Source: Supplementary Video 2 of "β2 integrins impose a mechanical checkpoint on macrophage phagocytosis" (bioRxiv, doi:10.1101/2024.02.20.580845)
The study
The authors make hydrogel (DAAM) microparticles, 9-11 µm across, of different stiffness (0.6 to 18 kPa), coat them with ligands that macrophages recognise, and test whether and how target stiffness affects phagocytosis.

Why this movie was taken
It shows live contacts with the softest particles (0.6 kPa, IgG-coated); a companion movie shows 18 kPa particles. The cells are mouse macrophages derived from HoxB8-ER immortalised progenitors, expressing f-Tractin-mCherry (magenta, reports F-actin). Particles are green; yellow arrows mark the particles of interest. Spinning disk confocal, 63× objective, z-slices 0.3 µm apart, one stack about every 10-15 s. After a title card there are two examples (the second is labelled 2B). Orthogonal views show three perpendicular slices with thin crosshair lines; 3D projections probably precede them, as in the companion movie. The clock printed in the frames is apparently h:min:s and may restart with each segment; whether zero is first contact is not stated. Scale bar 12 µm in the last orthogonal view.

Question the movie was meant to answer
When a macrophage contacts a soft particle, where is F-actin found over time, and what happens to the cell and the particle?

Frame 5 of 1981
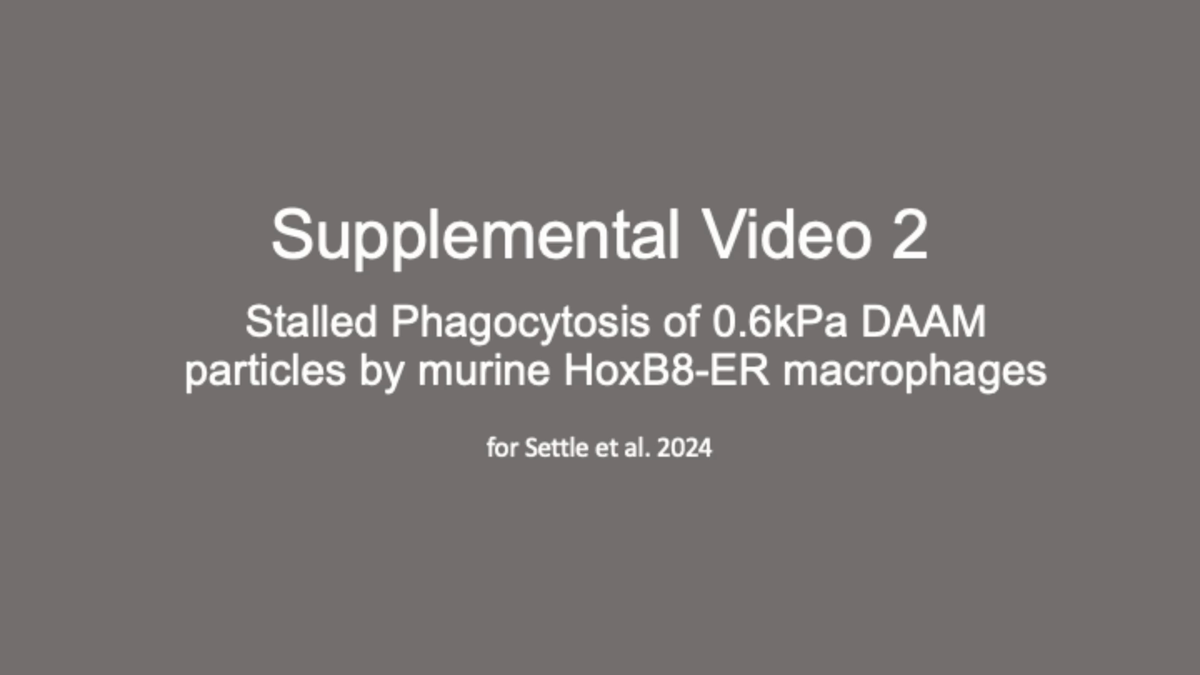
A macrophage eats an IgG-coated target by engaging it with Fcγ receptors, whose Syk and PI3K signalling drives Rho-family GTPases and Arp2/3 to polymerise branched actin beneath the membrane. In other work, this actin pushes a phagocytic cup up around the target as fresh receptors bind at its rim; actin then clears from the base, and the rim closes to seal a phagosome. A 9-11 µm particle is close to the size of the cell itself, so engulfing it demands much membrane and sustained force.

Here the ligand and size are those of an ordinary target, but the hydrogel is very compliant at 0.6 kPa. Receptors and adhesions pulling on it should meet little resistance, which could weaken mechanosensitive feedback, probably through integrins, and leave the cup unable to advance. f-Tractin-mCherry will show whether F-actin travels as a ring around the particle, stays at the contact, or disperses, and whether the soft particle is squeezed or dented.

No macrophage or particle is visible yet, only a title card. Its words "Stalled Phagocytosis" give the authors' reading, that uptake begins but does not finish; the coming frames must show where it stops and what actin does there.

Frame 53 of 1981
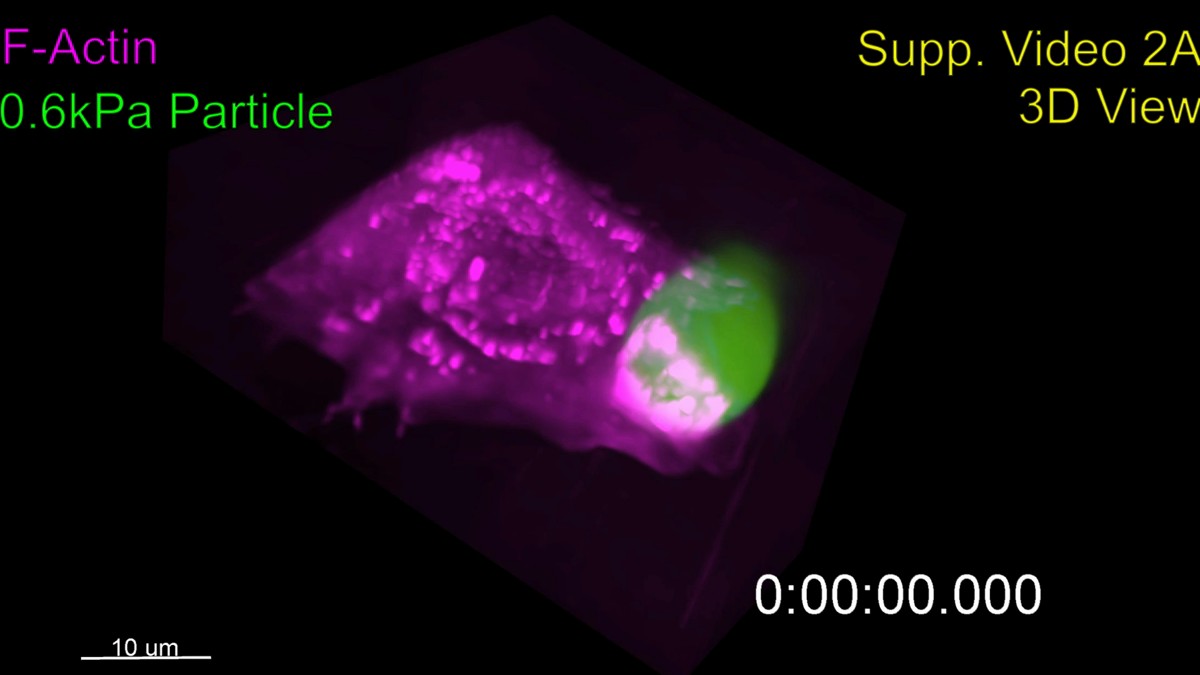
The macrophage has already engaged the soft particle at its edge and is concentrating F-actin there, so Fcγ receptor signalling can evidently start actin assembly on a 0.6 kPa target. Since this patch is present at clock zero, first contact probably came earlier. F-actin is densest where the particle meets the cell body, and covers only part of its surface; a fainter, streaky sheet reaches over another part, and the far side looks bare. This fits a partial cup, though a projection cannot show how deep it goes.

Within the patch, f-Tractin marks bright clumps around a dimmer middle. They resemble the podosome-like "teeth" described in other phagocytic cups, where actin pushes against the target while myosin links the teeth. The particle shows no clear dent. Elsewhere the spread cell carries many F-actin puncta, some in a ring, probably podosomes gripping the substrate. One time point cannot show whether the cup is advancing or stalled.

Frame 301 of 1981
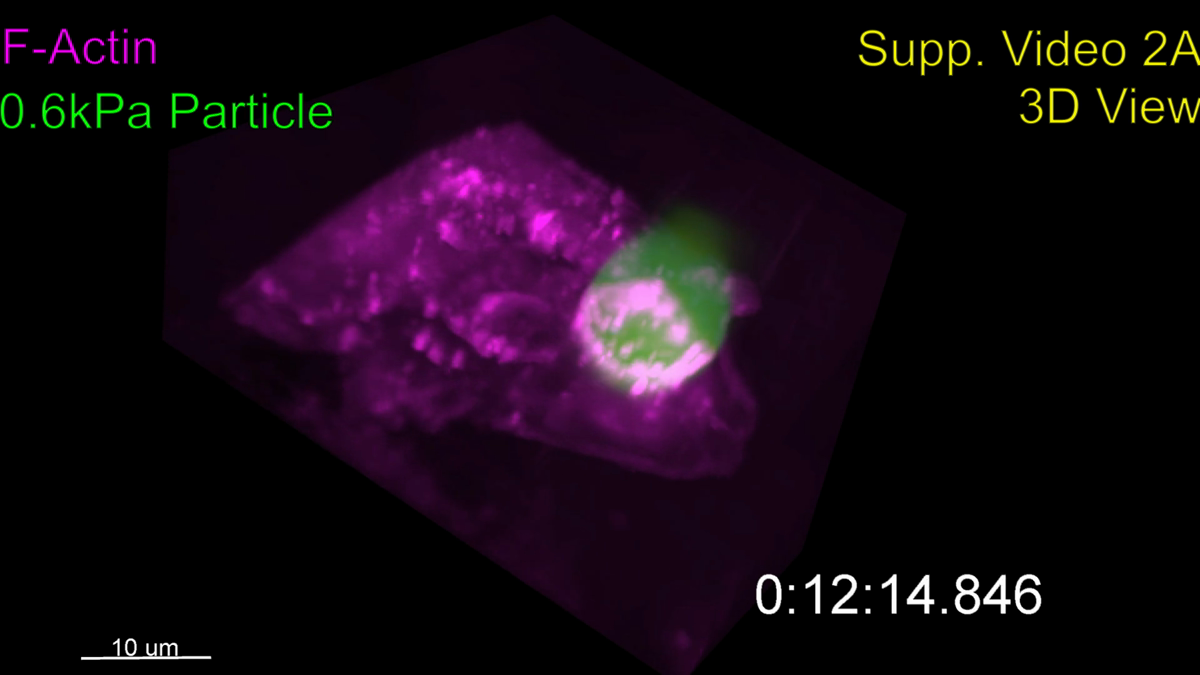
The macrophage opens its dense F-actin patch into a broad ring around a dimmer, dotted centre within the first three and a half minutes, and the ring then widens little in this projection. From about 3.5 until past 12 minutes it stays close to 9 µm across on the particle. Actin is clearly still turning over, because the clumps rearrange and puncta persist inside the ring, so receptor signalling and assembly remain active. The cup may be stalled, with teeth pushing and pulling on a gel that yields too easily to drive the rim forward, but a rim climbing along the line of sight would hardly show here.

The cell is not idle: the particle shifts about 4 µm toward the cell body, a thin lamella spreads beside it, and a small protrusion appears at its far edge. The fully bare area shrinks, either because faint membrane covers it or because the particle rotates; no closed actin shell forms. Elsewhere, the podosome-like puncta thin out, and folds resembling ruffles appear, perhaps as actin is redistributed.

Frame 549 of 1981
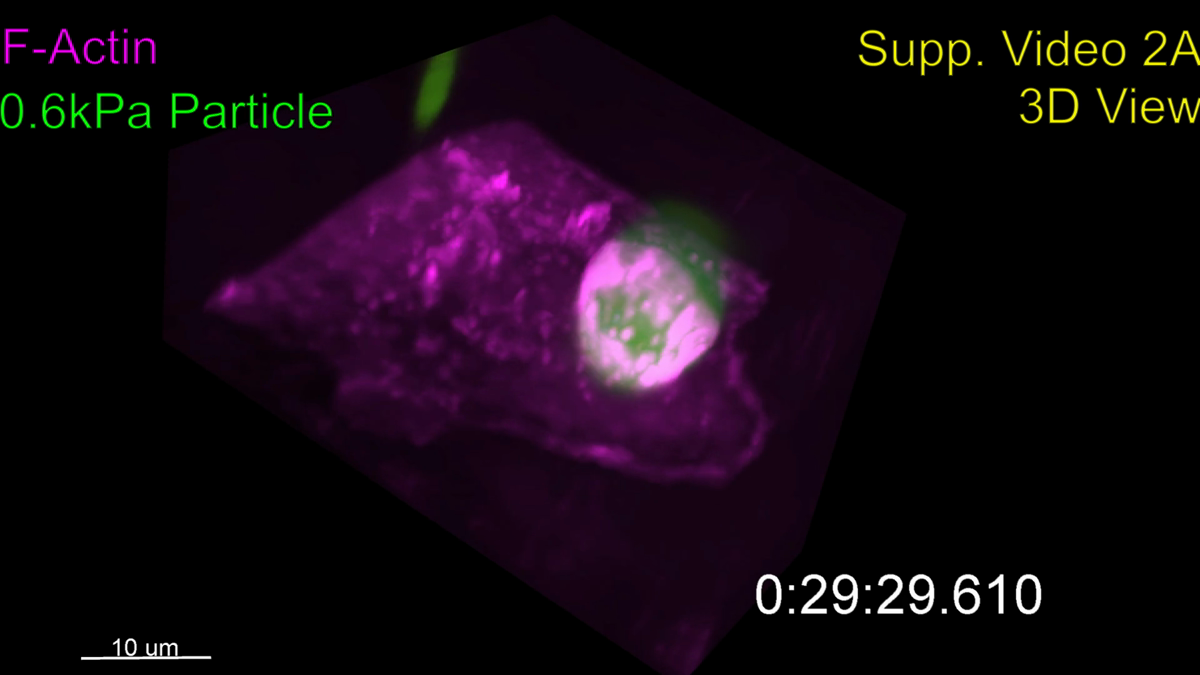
The macrophage is creeping its cup over the soft particle rather than holding it still. Over 17 minutes, the uncovered cap beyond the rim narrows by about 3 µm in this projection, mostly between about 15 and 24 minutes, with a smaller step near 28 minutes. Particle rotation or a tilting cup could account for part of that change. Even so, the far cap stays largely uncovered, carrying only faint actin specks, and no phagosome closes.

The F-actin band thickens and brightens, so that the patch grows from about 9 to 10 µm across, while puncta keep rearranging in its dimmer centre. Receptor signalling is therefore probably sustaining Arp2/3-driven assembly, but much of that actin builds up along the contact instead of moving off with a narrow leading rim. Clumps and ruffle-like folds still come and go in the cell body, and the lamella beside the particle persists, so the cell remains active. A second particle enters the imaged volume near the cell at about 28 minutes, without visible actin recruitment yet.

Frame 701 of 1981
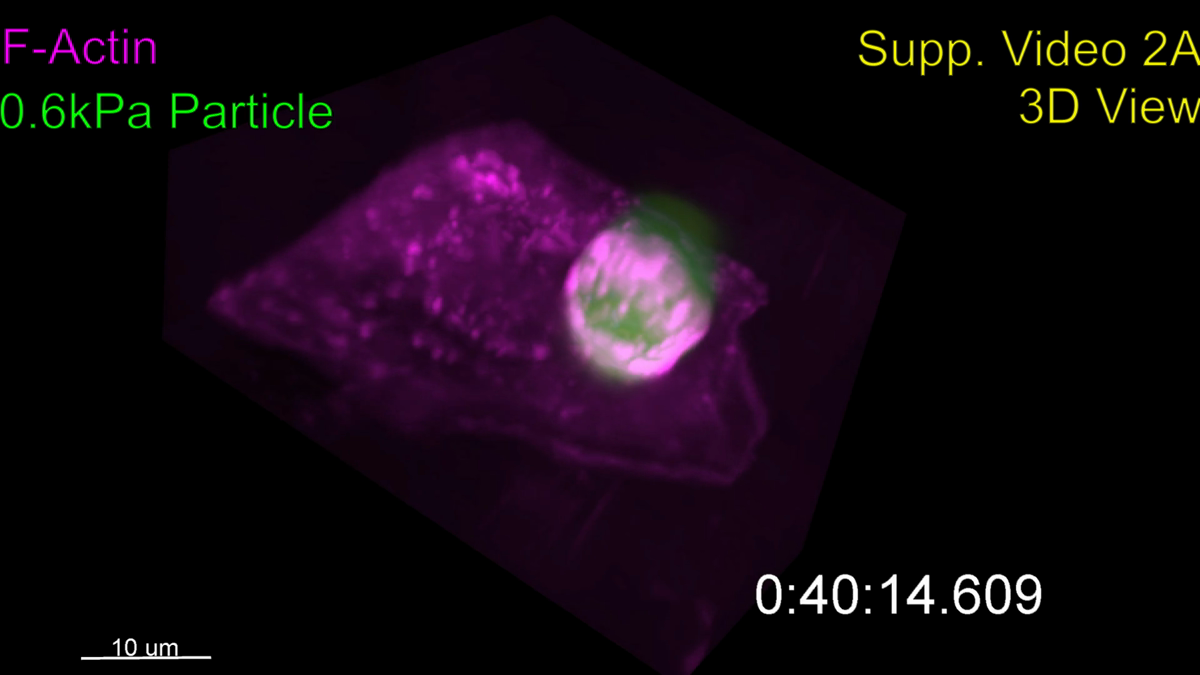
The macrophage now holds its cup at a standstill. Over nearly 11 minutes the F-actin patch stays about 11 µm across, its rim gains no clear ground, and the far cap remains largely bare. The creep I described earlier has therefore not continued toward closure, which strengthens the case for a stall.

The contact is still far from inert: clumps and short streaks of F-actin keep rearranging between neighbouring time points, and the dimmer centre repeatedly partly fills and reopens. Fcγ receptor signalling is probably still feeding assembly there, with polymerisation roughly balanced by disassembly, so actin cycles in place without driving the rim outward or clearing fully from the base.

Cup and particle shift together by about 1 µm toward the cell body, mostly around 34-37 minutes, perhaps through a weak pull or simple cell movement. Elsewhere, a ruffle-like actin cluster brightens to a peak near 36 minutes, stays prominent until about 39 and has largely faded by 40, so the cell still remodels actin away from the target. The second particle leaves the imaged volume by 33 minutes, without visible capture.

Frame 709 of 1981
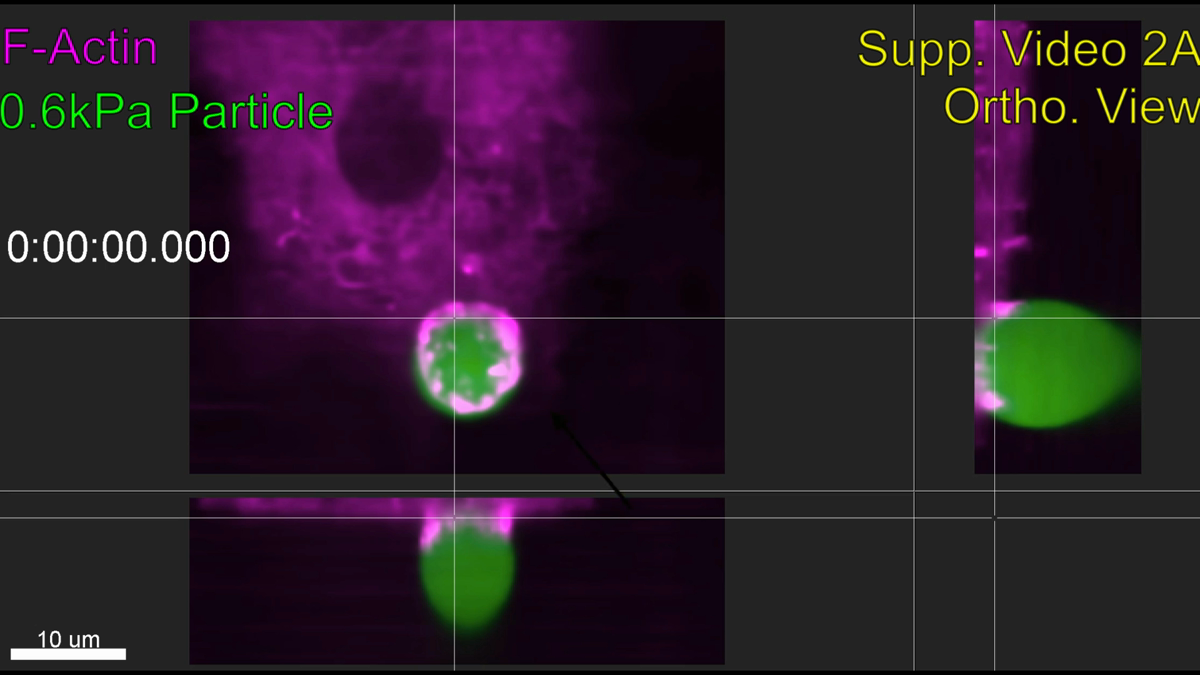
The clock has returned to zero, so this is probably the same 2A contact seen in section rather than later behaviour. The sections answer the depth question: the macrophage has built a shallow cup. F-actin walls climb about 2-4 µm up the particle from the thin, spread part of the cell, unevenly around it, while most of the particle stands free with no detectable actin cap. Receptor signalling has therefore organised a cup by this point, but the cup has yet to pass the particle's widest part.

Within the slice, actin forms a ring of bright clumps, several projecting inward, which strengthens the "teeth" reading and suggests local pushing into the gel. The ring's open middle is largely particle interior, so it does not show actin clearing; the side view still shows puncta near the base.

The particle looks egg-shaped, perhaps because the cup squeezes it, but axial blur also stretches it, so deformation remains unproven.

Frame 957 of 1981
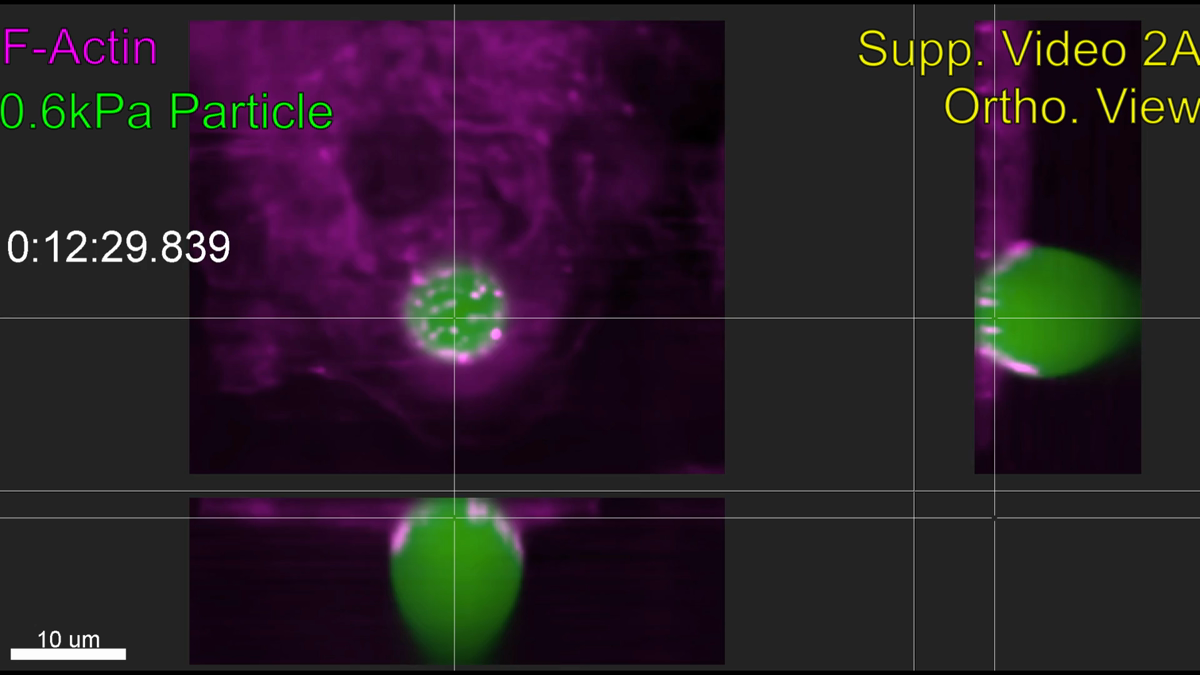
The macrophage moves its densest F-actin up the particle and leaves a bed of actin spikes at the base. In the near-central side section, both walls rise, from roughly 2-3.5 µm to about 5 µm, approaching the particle's widest part. The ring at the fixed slice height begins to thin by about four minutes and breaks up after about seven, and discrete puncta fill the contact from about 8 minutes. Those puncta match short rods in the side view that reach 1-2 µm into the particle, so they are probably podosome-like protrusions indenting the soft gel, the best evidence yet for "teeth", like those seen to dent deformable targets in other macrophage cups (PMC8585483). Actin has therefore cleared only in part from the base, and no actin covers the far end.

The particle is drawn about 4 µm toward the cell body while a faint lamella spreads around it. That shift carries it across one of the fixed sections, explaining its apparent growth there.

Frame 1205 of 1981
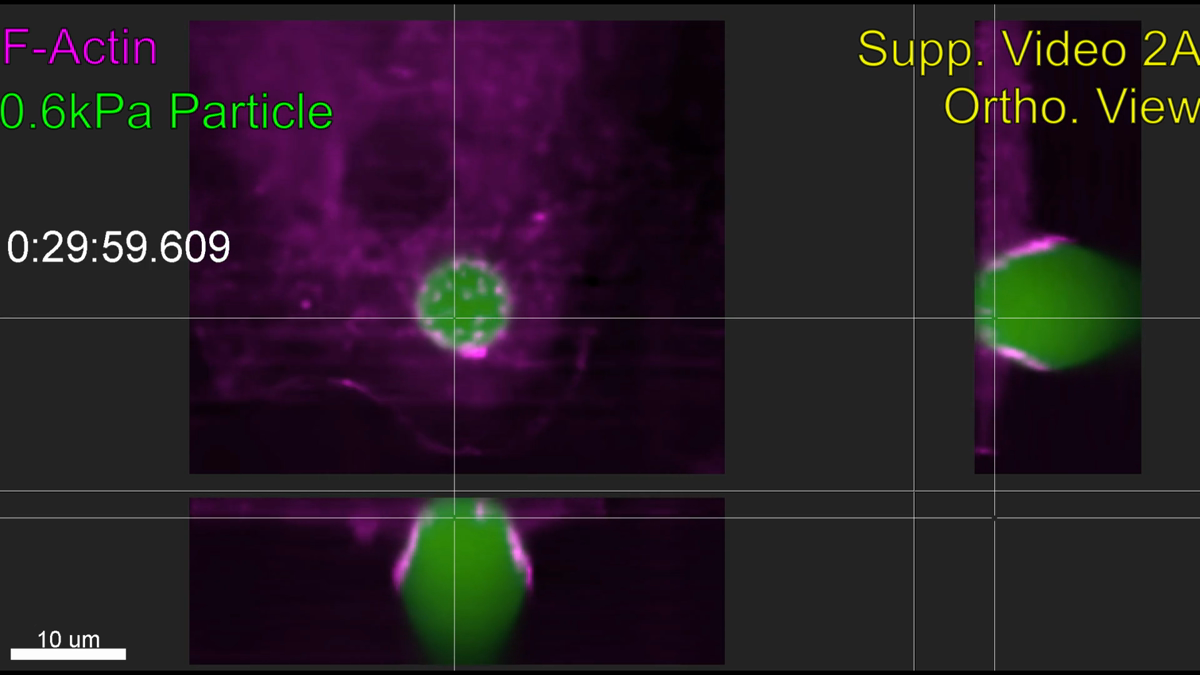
The macrophage slowly climbs the soft particle and probably squeezes the part it already holds. In section the actin wall's upper edge rises from about 5 µm to about 8 µm above the base on the side facing the cell body, mostly between about 18 and 27 minutes, and only to 6-7 µm elsewhere, so the creep I inferred from the projection was at least partly real and uneven. The far end still carries no detectable actin.

As the wall rises, the gel inside the cup becomes straighter-sided and about 1 µm narrower at 2-4 µm above the base, while its width at 6 µm and above hardly changes, so its widest point shifts outward with the rim. Constant axial blur or focus drift cannot explain that change, although a small sideways shift adds to it, so the case for deformation is now stronger. Probably actin assembly and myosin contraction in the cup displace compliant gel ahead of the rim, leaving a bulge to pass.

At the base, puncta and short streaks keep exchanging. They dim centrally around 24-28 minutes but brighten again by 30, so F-actin clearance is not sustained. A bright actin clump comes and goes at the outer side of the cup from about 20 minutes.

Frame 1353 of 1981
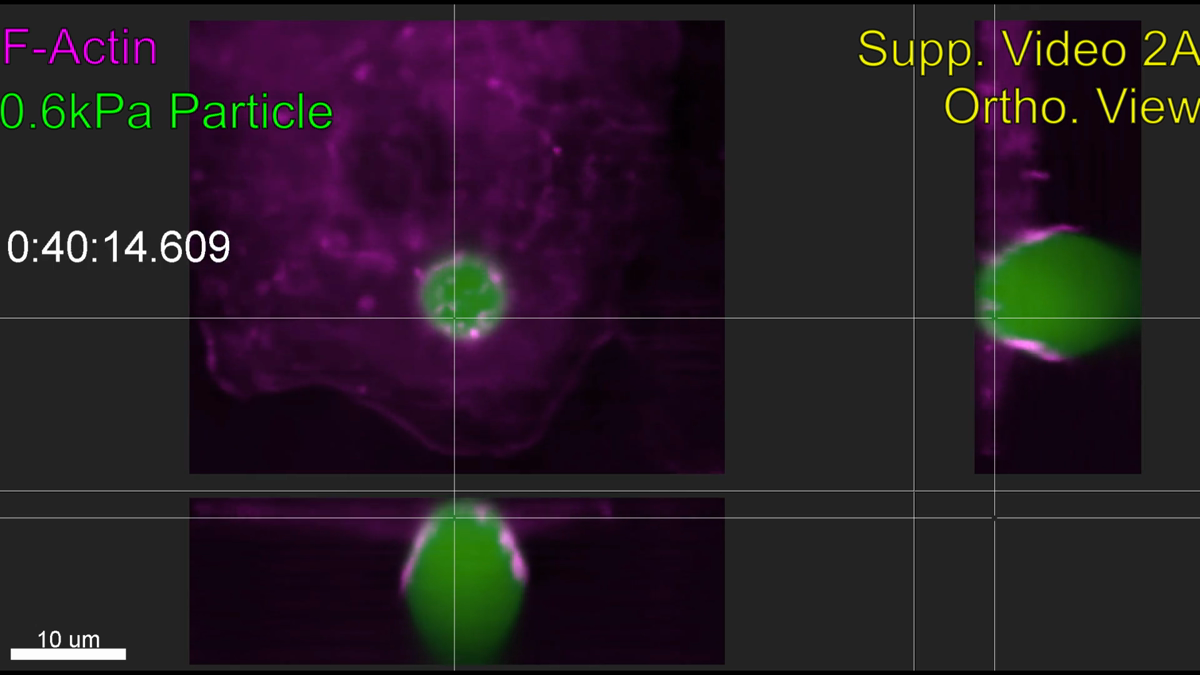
The macrophage stops raising its cup while F-actin keeps turning over. From 30 to 40 minutes the wall's upper edge fluctuates without trend, about 7-8.5 µm above the base on the side facing the cell body and 6-7 µm elsewhere, and no actin appears over the far end, so the earlier climb has given way to a stall near the particle's widest part. Probably receptor-driven assembly persists, but its force goes into pinching yielding gel instead of extending the rim. The narrowed, tapering base persists; its further narrowing near 35 minutes coincides with a small focus step and a shift of about 1 µm toward the cell body, so it need not be extra squeezing.

Basal teeth keep exchanging: puncta look sparse near 35 minutes, then brighten into clumps and streaks by 38, though that focus change may contribute to the dip. The outer clump shrinks after about 34 minutes, so it was not a lasting structure. Actin folds rise from the cell body near 35 minutes, and one flares beside the rim near 37 but is gone by 38. The cell can still make protrusions, but these do not advance the cup.

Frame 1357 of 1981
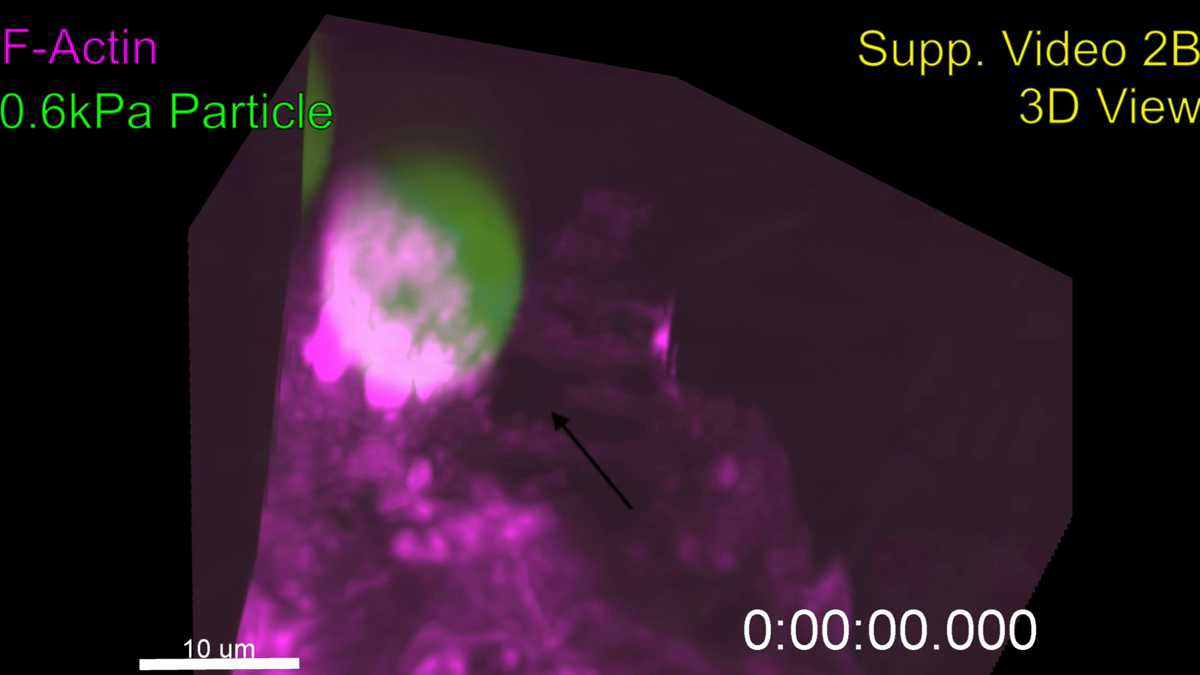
A different macrophage has engaged a soft particle, and it too has built a dense F-actin cup by clock zero, so contact probably began earlier. Fcγ receptor signalling can therefore drive strong actin assembly on a 0.6 kPa target in a second example. f-Tractin covers much of the near face as a clumpy sheet, with one small dim gap where the particle shows through, while the particle's other side looks bare. That again fits a partial cup, but a projection cannot give its depth.

The actin is brightest where the particle meets the cell body, in several rounded lobes that bulge beyond the particle's outline. They may be ruffles or actin piled up outside the cup, comparable to the transient outer clump in the first cell. The small gap is not yet evidence of basal clearance. Puncta and folds across the cell body show that actin is also assembled away from the target. Another particle lies at the edge of the volume, mostly cut off.

